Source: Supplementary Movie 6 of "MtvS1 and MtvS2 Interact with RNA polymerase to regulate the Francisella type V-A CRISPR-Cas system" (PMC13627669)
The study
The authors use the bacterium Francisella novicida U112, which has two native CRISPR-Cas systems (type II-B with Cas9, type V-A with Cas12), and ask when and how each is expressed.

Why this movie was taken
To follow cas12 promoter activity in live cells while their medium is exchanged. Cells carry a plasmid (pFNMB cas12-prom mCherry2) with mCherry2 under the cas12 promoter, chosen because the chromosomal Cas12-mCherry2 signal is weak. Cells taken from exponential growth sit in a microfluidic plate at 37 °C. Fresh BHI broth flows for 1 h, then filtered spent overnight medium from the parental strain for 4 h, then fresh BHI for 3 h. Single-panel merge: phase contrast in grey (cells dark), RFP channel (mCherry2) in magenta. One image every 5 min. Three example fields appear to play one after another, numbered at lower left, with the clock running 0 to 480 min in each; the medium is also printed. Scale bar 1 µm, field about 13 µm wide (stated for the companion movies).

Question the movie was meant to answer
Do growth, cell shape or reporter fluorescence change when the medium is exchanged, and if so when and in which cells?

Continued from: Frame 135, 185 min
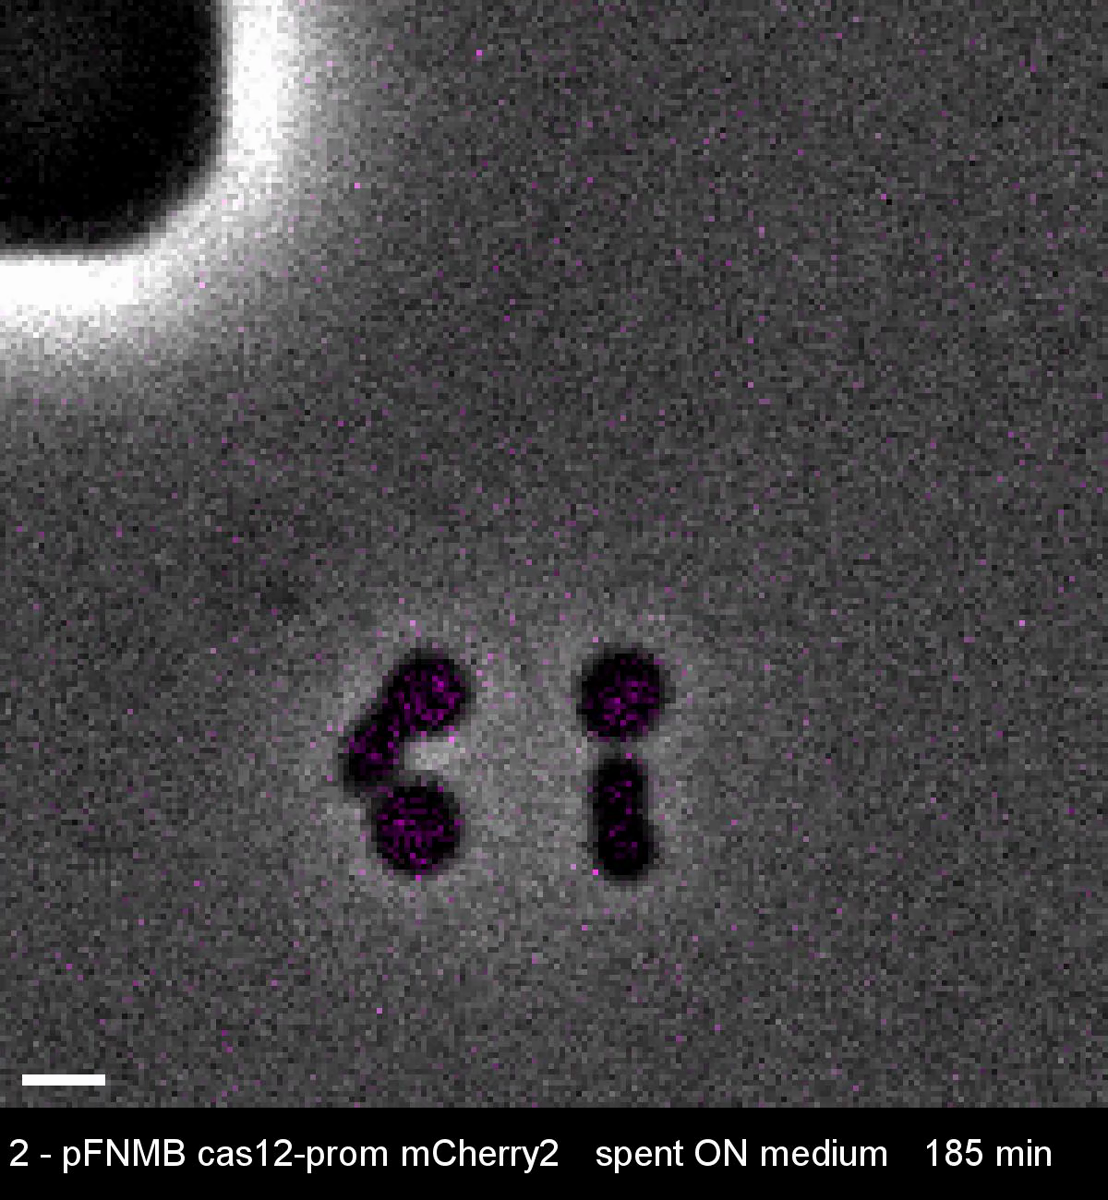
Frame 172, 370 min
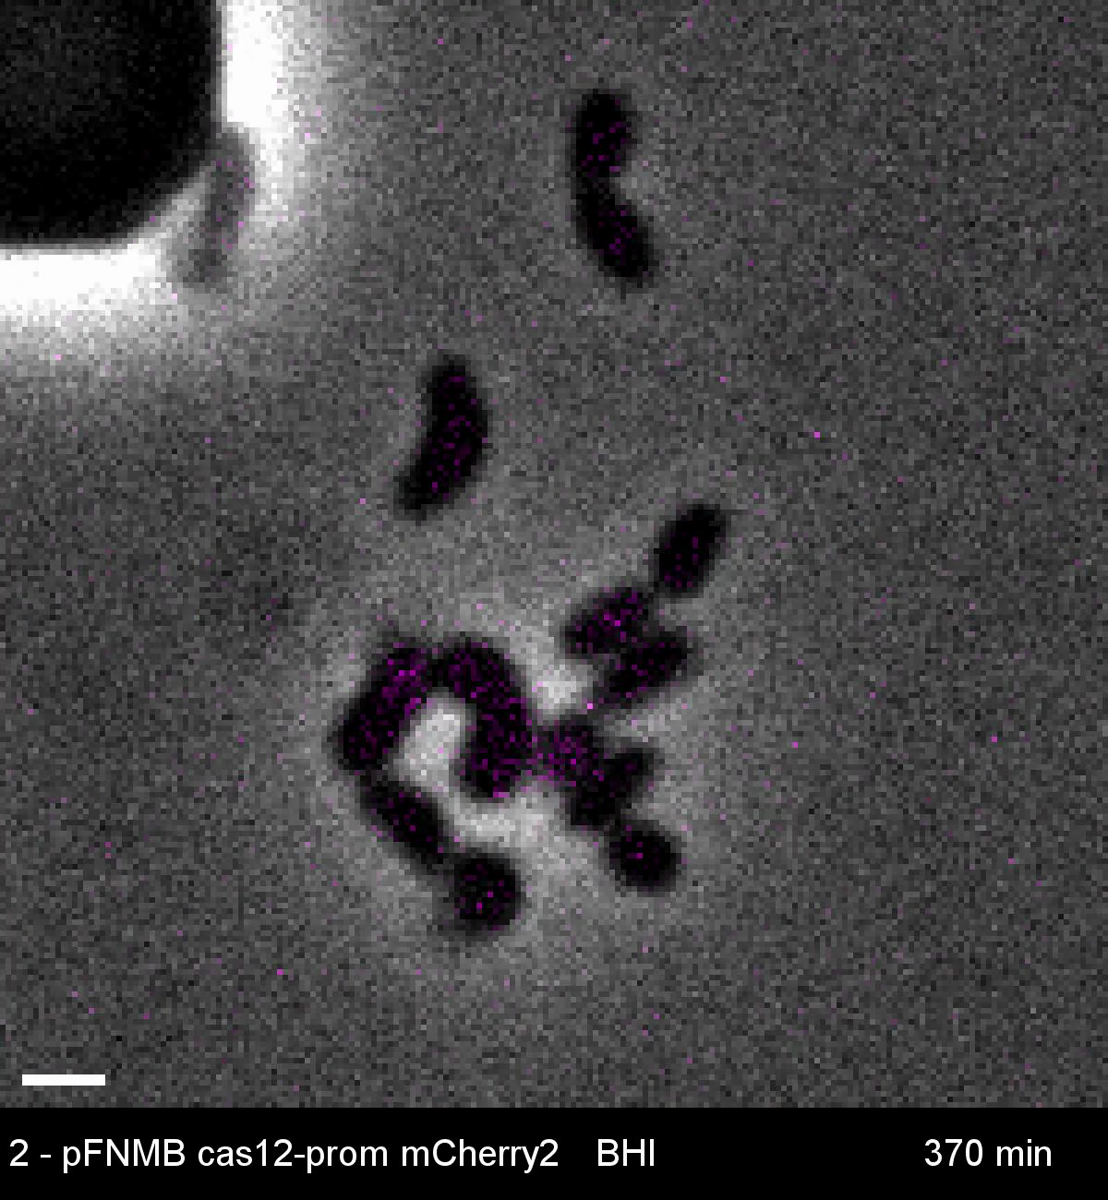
The bacteria keep accumulating mCherry2 to the end of spent medium, then return to rod growth in BHI and lose signal per cell, repeating the first field. Reporter peaks around 300 min and is already slipping in the upper cell of the separate pair at 310 min. It is much dimmer at 340 min and faint by 370 min, as the colony opens from four visible bodies into roughly ten rods. Dilution and thinning probably explain much of the drop; repression remains possible.

Between 245 and 275 min the two-lobed daughter of one founder draws into a single round outline, the brightest body. Its area hardly changes, whereas complete stacking would hide about a third, so incompletely separated daughters probably rounded up together, perhaps with some overlap. The other founder's round cell slowly becomes oval before BHI returns, then lengthens from 1.4 to 1.9 µm by 315 min and is two rods by 320 min. This continuous outgrowth supports a true coccus-to-rod change rather than tilting.

Its sister, the rod that never rounded, brightens only slightly and at 300 min shows about a quarter of the round cell's signal. Their widths differ too little for thickness to explain this, so promoter output or plasmid dosage probably differs. The distant rods and the one beside the pillar probably drifted in, so they should not be counted as growth.

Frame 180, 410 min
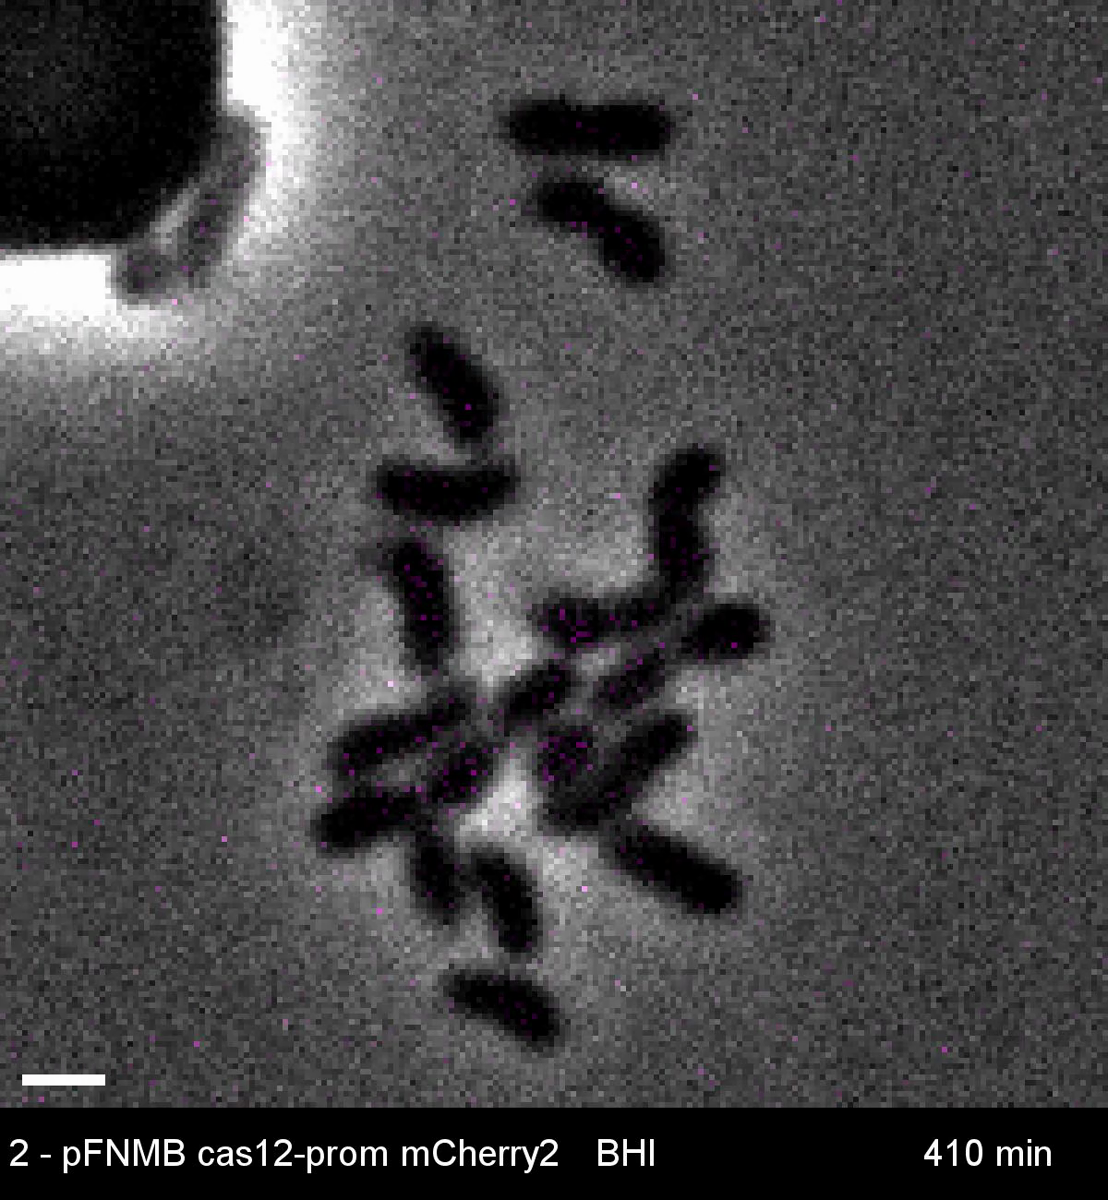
The bacteria are now in sustained growth in fresh BHI, and the mCherry2 left from spent medium fades toward the noise. The isolated pair shows the pace best: its daughters part by 385 min, and each lengthens from about 1.6 to 2 µm by 405-410 min, with new midcell constrictions. That suggests a mass doubling of roughly 50-60 min. The curved rod beside the colony also divides by about 395 min, and the colony itself grows from roughly ten to about fifteen rods.

Two round bodies at the lower edge become rods faster than these flat cells lengthen, so they were probably newborn or upright cells tipping over. Such discs come and go within 5-10 min, unlike the slow rounding in spent medium, so they do not argue against it.

Reporter lingers in central cells, longest in a compact, little-enlarging body, and is almost undetectable in outer rods by 410 min. Slower growth or an upright posture could explain its retention. Growth here dilutes only about a third to a half of inherited mCherry2, so thinning and the detection limit may exaggerate the fall; promoter repression remains unproven.

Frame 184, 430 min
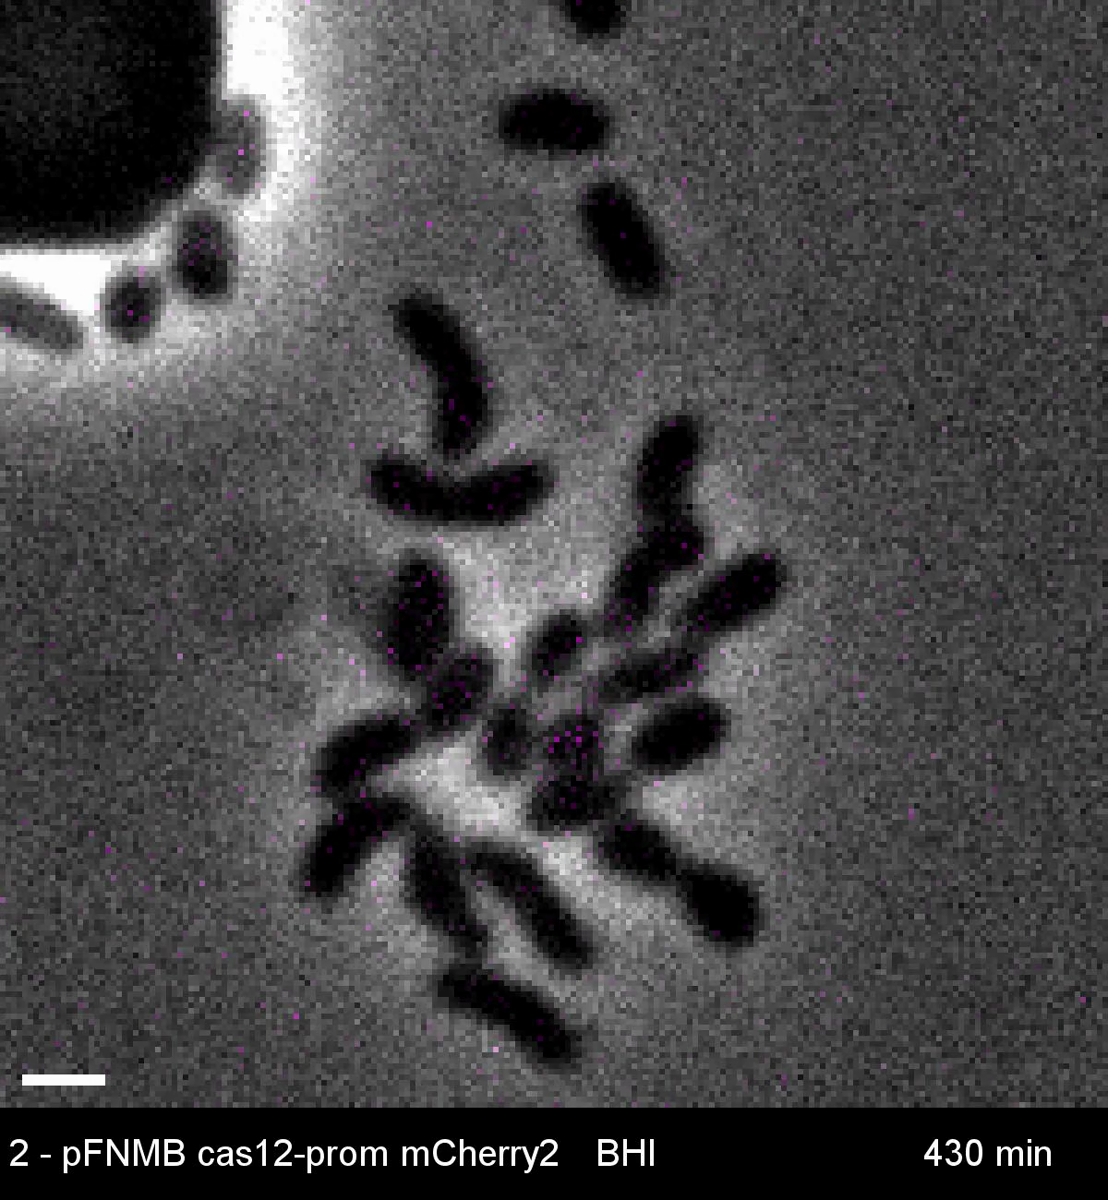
The bacteria keep dividing steadily in BHI, with too little new mCherry2 to rebuild the lost reporter signal. The lowest rod at the colony's margin lengthens from about 1.4 to 1.85 µm without dividing, implying a doubling time near 55 min. Several neighbours finish division: the lower-right rod constricts by 420 min and becomes two bodies by 425 min, and a slender central rod separates into two by 430 min. The colony reaches about twenty cells.

Loosely held cells are also shifting or leaving. One daughter of the isolated pair is gone at 415 min, and at least two small bodies bearing specks of reporter disappear from their places in the cluster by 420 min, probably tipped, displaced or washed away. So dilution is not the only cause of the colony's fading.

Reporter specks remain clearest in one compact central body. If it stands upright, its growth is hidden and its signal exaggerated; slow growth is the alternative. Most other cells are near noise, so promoter shutdown still cannot be separated from low basal output.

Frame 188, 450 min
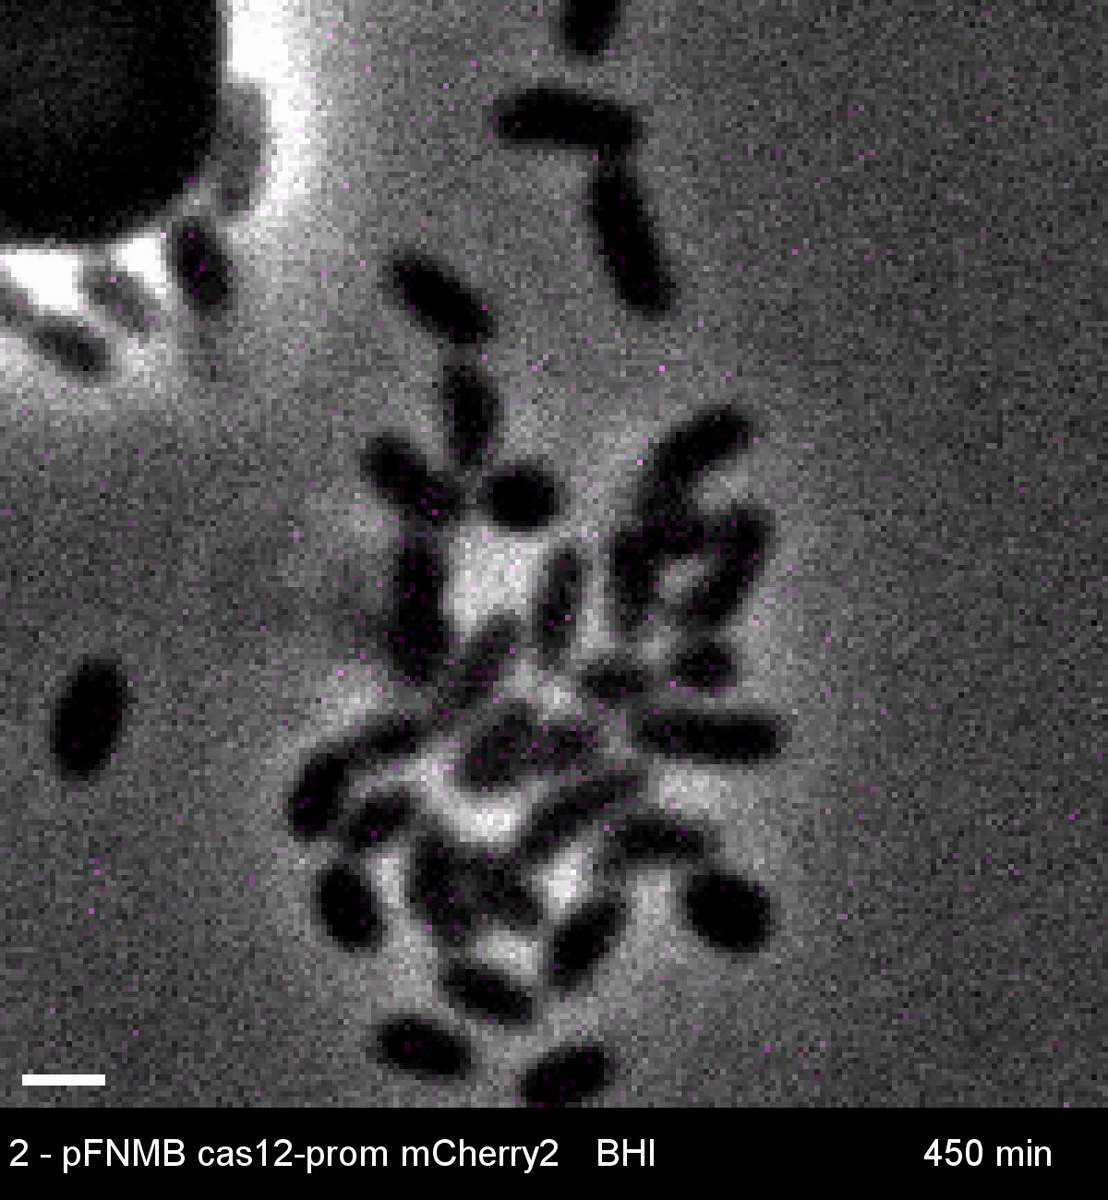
The bacteria remain in steady growth, and a cluster of divisions takes the colony from about twenty to the high twenties. The bent rod beside the colony and a slender lower rod each separate by 440 min. A central rod and the lowest rod follow by 450 min, when the two halves of the lowest rod lie apart. Two flat free rods lengthen by roughly a quarter in 20 min, a doubling time near 60 min. The isolated cell to one side and one at the colony's lower margin appear abruptly at 450 min, so they probably drifted in.

The compact central body loses most of its mCherry2 specks between 435 and 450 min as its outline becomes a flatter, oblong rod. Growth at this pace dilutes only about a fifth in 15 min, so tipping or unstacking, perhaps with bleaching, likely contributes. That favours an upright cell over the slow-growing one. With nearly every cell now near noise, cas12 promoter output remains too low to rebuild signal.

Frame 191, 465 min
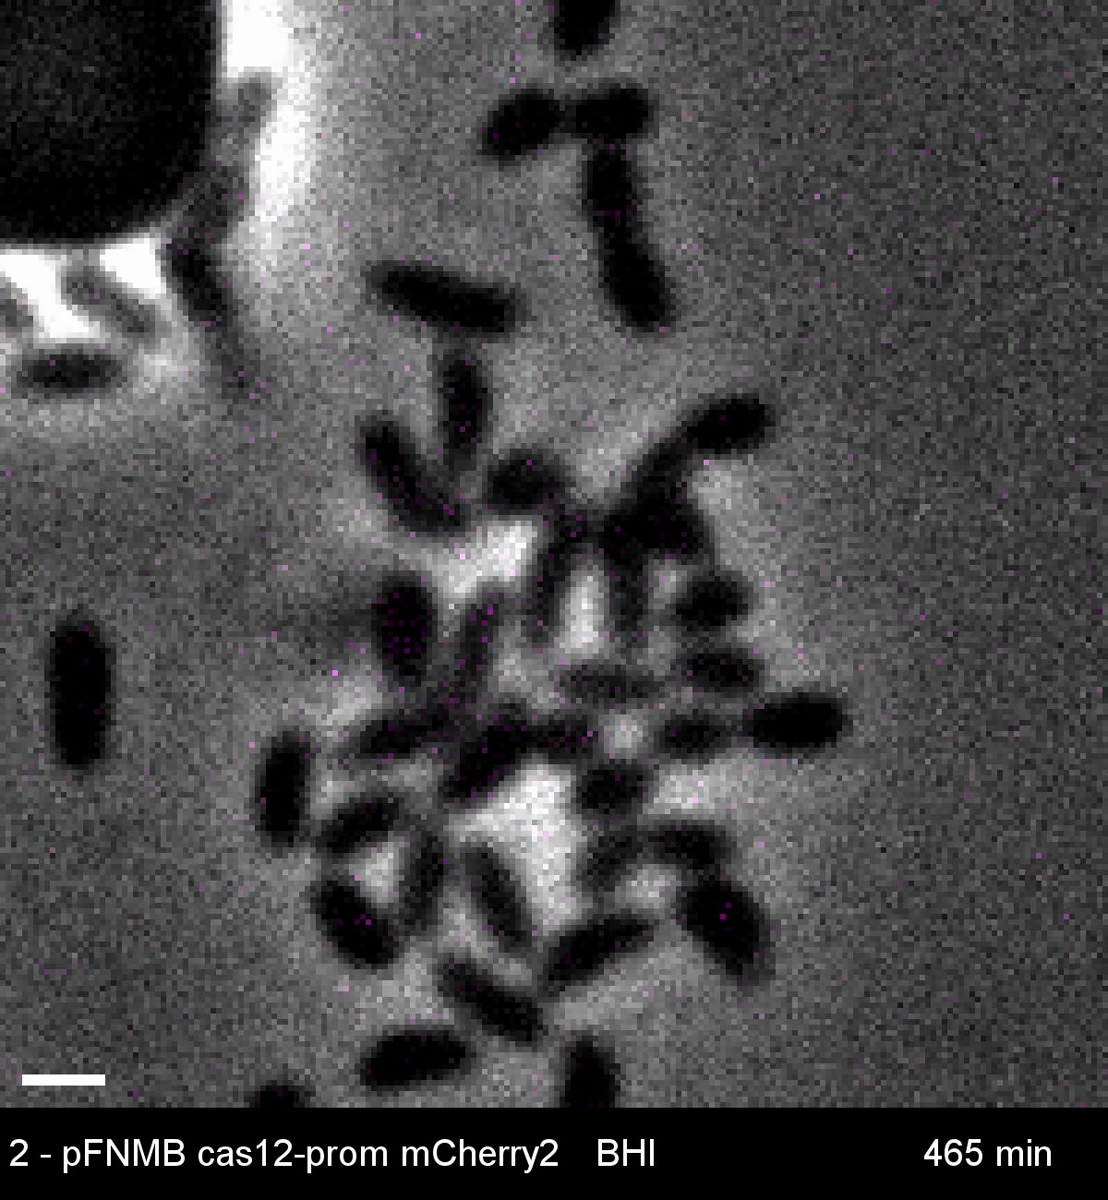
The bacteria keep growing and dividing in BHI, and several cells born about the same time now divide within minutes of each other. The bent rod at the colony's left edge separates by 460 min. By 465 min the rod on the right edge and the horizontal rod above the colony are each two cells, and the curved rod at lower right has probably split too. Two flat rods lengthen from about 1.5 to 1.8 µm in 15 min, a doubling time near 50-60 min, so growth shows no sign of slowing.

The colony reaches only about thirty cells because divisions are partly offset by loss. By 455 min the upper parts of two elongated bodies are gone, and the lower half of a newly constricted central rod disappears by 465 min. Flow probably carries daughters away once they separate, though tipping is possible.

mCherry2 stays at scattered specks near noise in old and newborn cells alike, so growth in BHI continues without detectable cas12 promoter reactivation.

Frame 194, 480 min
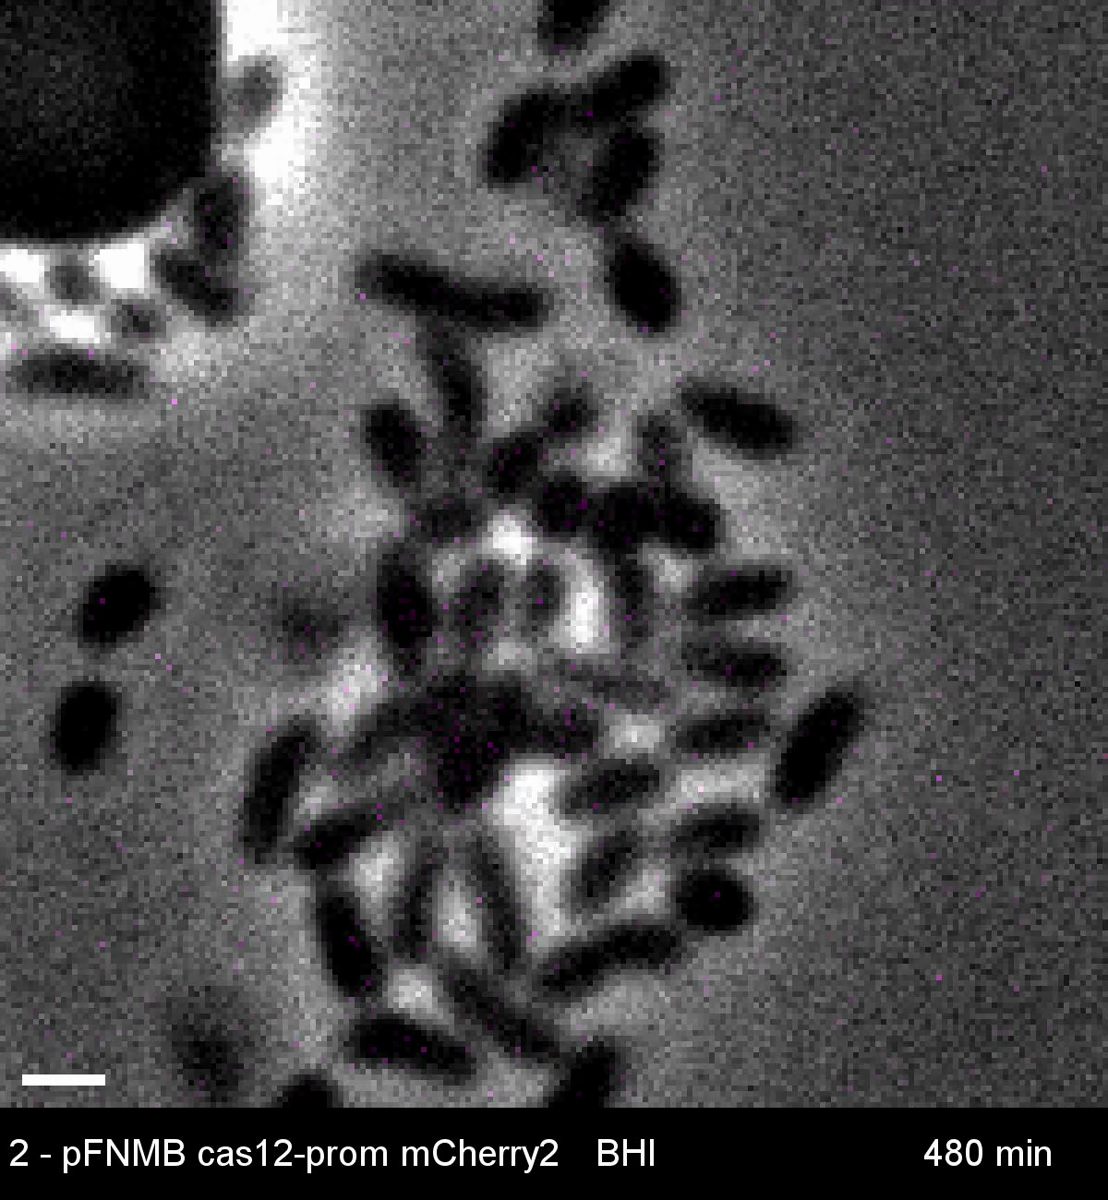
The bacteria reach the end of this field still growing and dividing in BHI, with no sign of renewed reporter output. The isolated cell shows a full division: a waist deepens by 470 min, the two halves bend at it by 475 min, and the daughters lie clearly apart by 480 min. The curved rod at the upper right separates around 470 min and a rod at the colony's upper left by 475 min. The horizontal rod above lengthens from about 1.9 to 2.3 µm and gains a waist, consistent with a doubling time near 50 min.

One right-edge rod swings freely, and the lower-right one becomes a disc between 470 and 475 min, too fast for remodelling, so it probably tipped upright or lost a daughter.

mCherry2 persists only as faint specks, mainly where central cells overlap. This field therefore repeats the first: reporter rises during arrest and disappears with regrowth, though dilution and promoter repression remain inseparable.

